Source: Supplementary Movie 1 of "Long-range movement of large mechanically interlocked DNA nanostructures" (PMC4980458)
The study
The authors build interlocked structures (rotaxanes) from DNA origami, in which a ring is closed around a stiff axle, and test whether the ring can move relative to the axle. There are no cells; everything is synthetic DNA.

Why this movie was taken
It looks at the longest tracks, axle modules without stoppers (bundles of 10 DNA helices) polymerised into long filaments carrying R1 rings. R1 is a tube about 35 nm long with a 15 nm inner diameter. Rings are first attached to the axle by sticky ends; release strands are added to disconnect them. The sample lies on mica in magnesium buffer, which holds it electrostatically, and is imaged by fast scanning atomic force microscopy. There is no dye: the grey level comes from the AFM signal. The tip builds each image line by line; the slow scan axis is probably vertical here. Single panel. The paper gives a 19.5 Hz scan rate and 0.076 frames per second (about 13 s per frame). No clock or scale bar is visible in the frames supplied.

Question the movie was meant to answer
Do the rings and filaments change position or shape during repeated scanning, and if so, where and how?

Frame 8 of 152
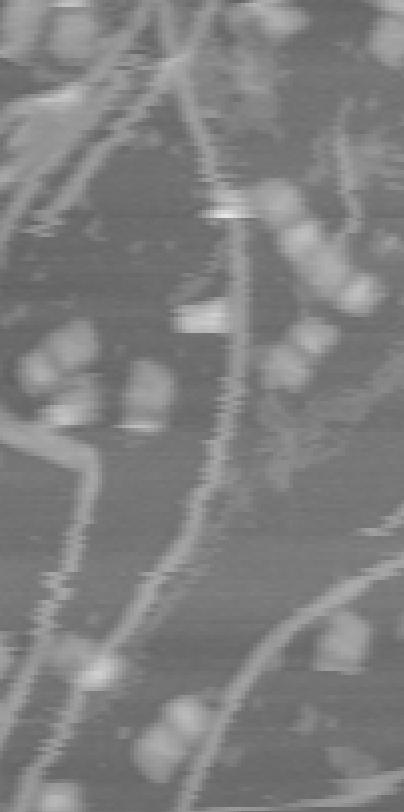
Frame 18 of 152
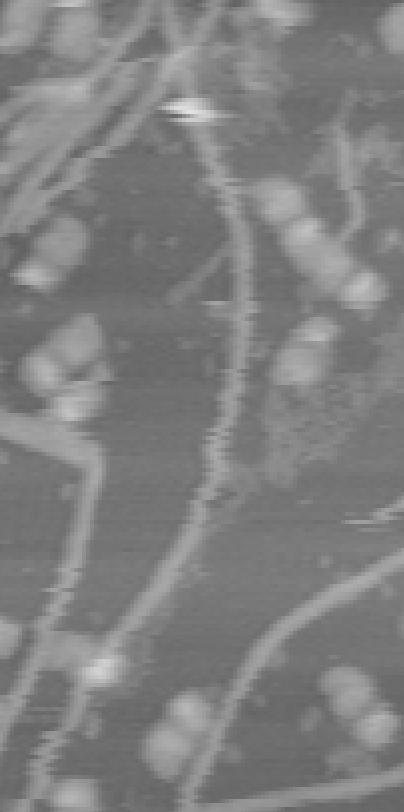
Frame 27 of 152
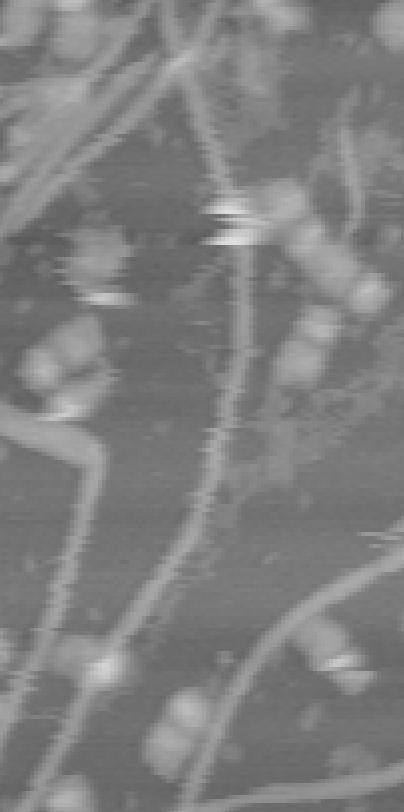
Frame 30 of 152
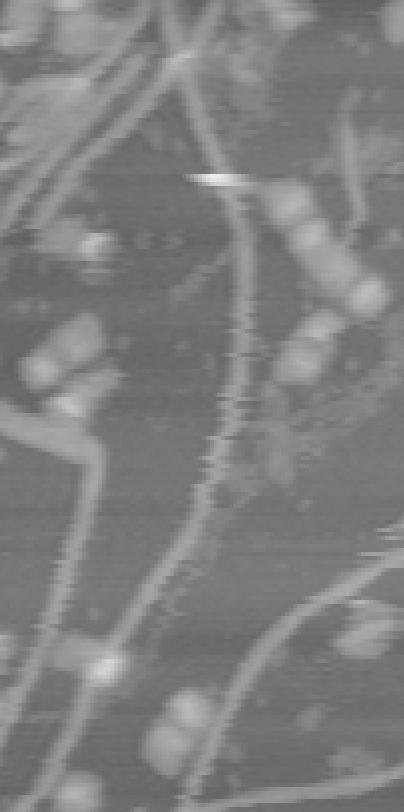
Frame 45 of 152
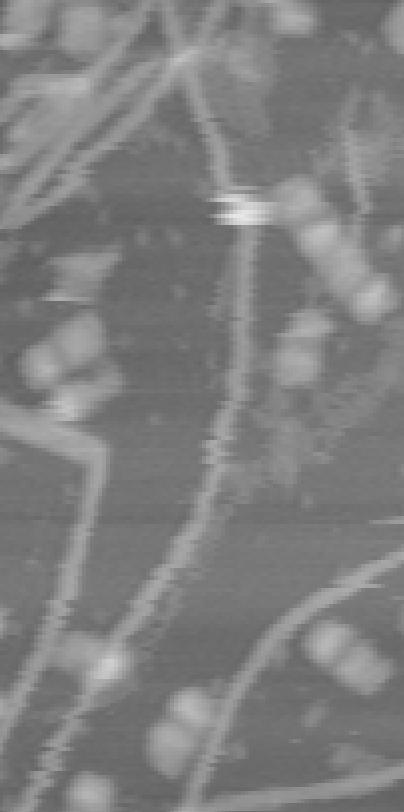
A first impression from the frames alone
A thin branching strand, rather than the row, may have been the ring's first outward stopper. Seen: until about frame 61, most outward runs end beside the row. This is just above the place where the faint strand meets the axle (compare frames 27, 31, 35, 39, 53, 57, 61). When the ring stops farthest out (31, 39, 57), the strand seems to emerge lower on the axle than when the ring is near the crossing (22, 30, 52), as if the ring covers or pushes its root. The notes show bare mica between row and axle, so the row is a poor obstacle. Long runs to the pair and the bend begin around frame 65, when the strand is no longer clear on this side. Inference: a short DNA side branch can hold a ring closed around the axle until it is folded flat, swept aside or displaced. A loose body would simply ride over or around it, so this would also support threading. The strand's contrast is weak and the correlation could be chance.

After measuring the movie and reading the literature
Side strand flips as DNA ring breaks through
In one movie, 25 of 25 pushes by a microscope tip failed to drive a DNA ring well past the root of a thin side strand, while 19 of the 21 pushes from frame 65 on did, and frame 65 is also when a similar strand first appears on the other side of the rod; whether the strand was the barrier is untested.

What cannot be tested comes first. The release happened once, in one ring, and the order of events within frame 65 is below the time resolution. Nothing here removes the strand. So the strand as cause is an inference.

The observation holds. The tip pushes the ring down in odd frames and up in even ones. A thin strand leaves the left of the axle at y about 245-250. In frames 15-63, 25 of 25 down-runs from the top end at y 275 or above; from 65 to 131, 19 of 21 end beyond y 300.

Ring and strand interact. In 33, 39, 51 and 57 the inner part of the strand leaves its usual line, and in three of these brightness appears lower; the line is back in up-scans 34, 36 and 38. In 41-63, when the strand is mostly folded along the axle, it is swung out in 4 of 4 runs that reach y 242 and scores lower in the 8 of 8 that do not (p=0.004, split chosen afterwards). The correlation of root and stop is 0.60-0.76 (n=16, 13), but with time removed it ranges from 0.39 (p=0.15) to 0.67 (p=0.016), not significant in two of four versions.

The first reader missed the sharpest event. In frame 65, the first long run, a similar strand shows on the right of the axle: 3 of 47 frames before, 73 of 88 from then on. A strand on the right does not generally block. That the two lines are one strand is inferred from timing and contrast.

Several results speak against the strand as sole stopper. Runs were not longer when it was folded in 40-50. The four-lobed row is at the same height and nearly touches the axle in the image before frame 44, so it cannot be dismissed as separated by bare mica; runs 81 and 127 still stop there. Against the row, it moved about 8 px away at 43-45 with no release, and did not move when release came. Axle height and noise give no sign of a force step.

The paper plots the stops (Fig 5d) without explaining them in the passages read; Supplementary Figs 17-20 mark no strand. Roadblocks for origami sliders are known from PMC8292359, where defects were inferred. What is left as new is one visible candidate roadblock that moved with the ring and switched side at release. Axles with one designed side strand would settle it.

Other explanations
1. The four-lobed row alone or with the strand is the stop (about 0.25). For: before frame 44 the axle-row gap reads about 20-30 grey levels above mica in many frames, pushed rings merge with the first lobe, and 81 and 127 stop at its height. Against: the row shifted about 8 px right at 43-45 with no general release (medians 236, n=15, and 231.5, n=10; p=0.82) and did not move at 63-67.

2. Breakthrough first, strand swept across by ring or tip; original hold was adhesion, a residual link or a ring defect (about 0.25). For: in 65 the last hits near the root are at y 239-242 and the strand is already on the right a few lines below, so order is unresolved; a swept strand also explains the swinging-out in far runs. Against: 25 of 25 stops cluster near the root.

3. Change of tip force alone (about 0.05). No step in axle height, mica noise or jitter of a fixed axle at 61-69; set-point not found in the Methods passages read, so a small change is possible.

4. Occlusion or scan-direction artefact. Unlikely for the displacement: down-scans with the ring high give the same line as up-scans in frames to 39 (257-259 against 255-263), and brightness reappears in a new place.

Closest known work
Nearest: PMC8292359 (opened). Origami pistons in tubes stick repeatedly at conserved sites, attributed to track defects such as single-stranded sites or angled joints. Same: local roadblock to an origami slider. Left as new: a visible candidate defect, seen to move with the ring and to change sides at release, once.
PMC4980458 (source, opened): plots the stops, gives no cause.
PMC12647877 (opened): SMC rings pass obstacles via a linker in the hinge or through the lumen; a protein motor, biochemical assay.
PMC12790351 (opened): force drives a small-molecule ring over a stopper or breaks the stopper; different scale, no imaging of the ring in passages read.
PMC7496922 (abstract only): fast AFM tips disturb weakly held molecules.

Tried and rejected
First line fit used mica columns crossed by a loose body and made false dark bands; redone with local background. Wide-patch row registration was spoiled by the moving pair; tight patch used. Area index of the left strand is noisy. Bright rows near y 343 in 11 and 15 are an off-axle body. A first right-strand index was confused by a strand lying on the axle; replaced by ridge contrast. My earlier wording that the right line persists almost without a break is withdrawn: 73 of 88 frames.

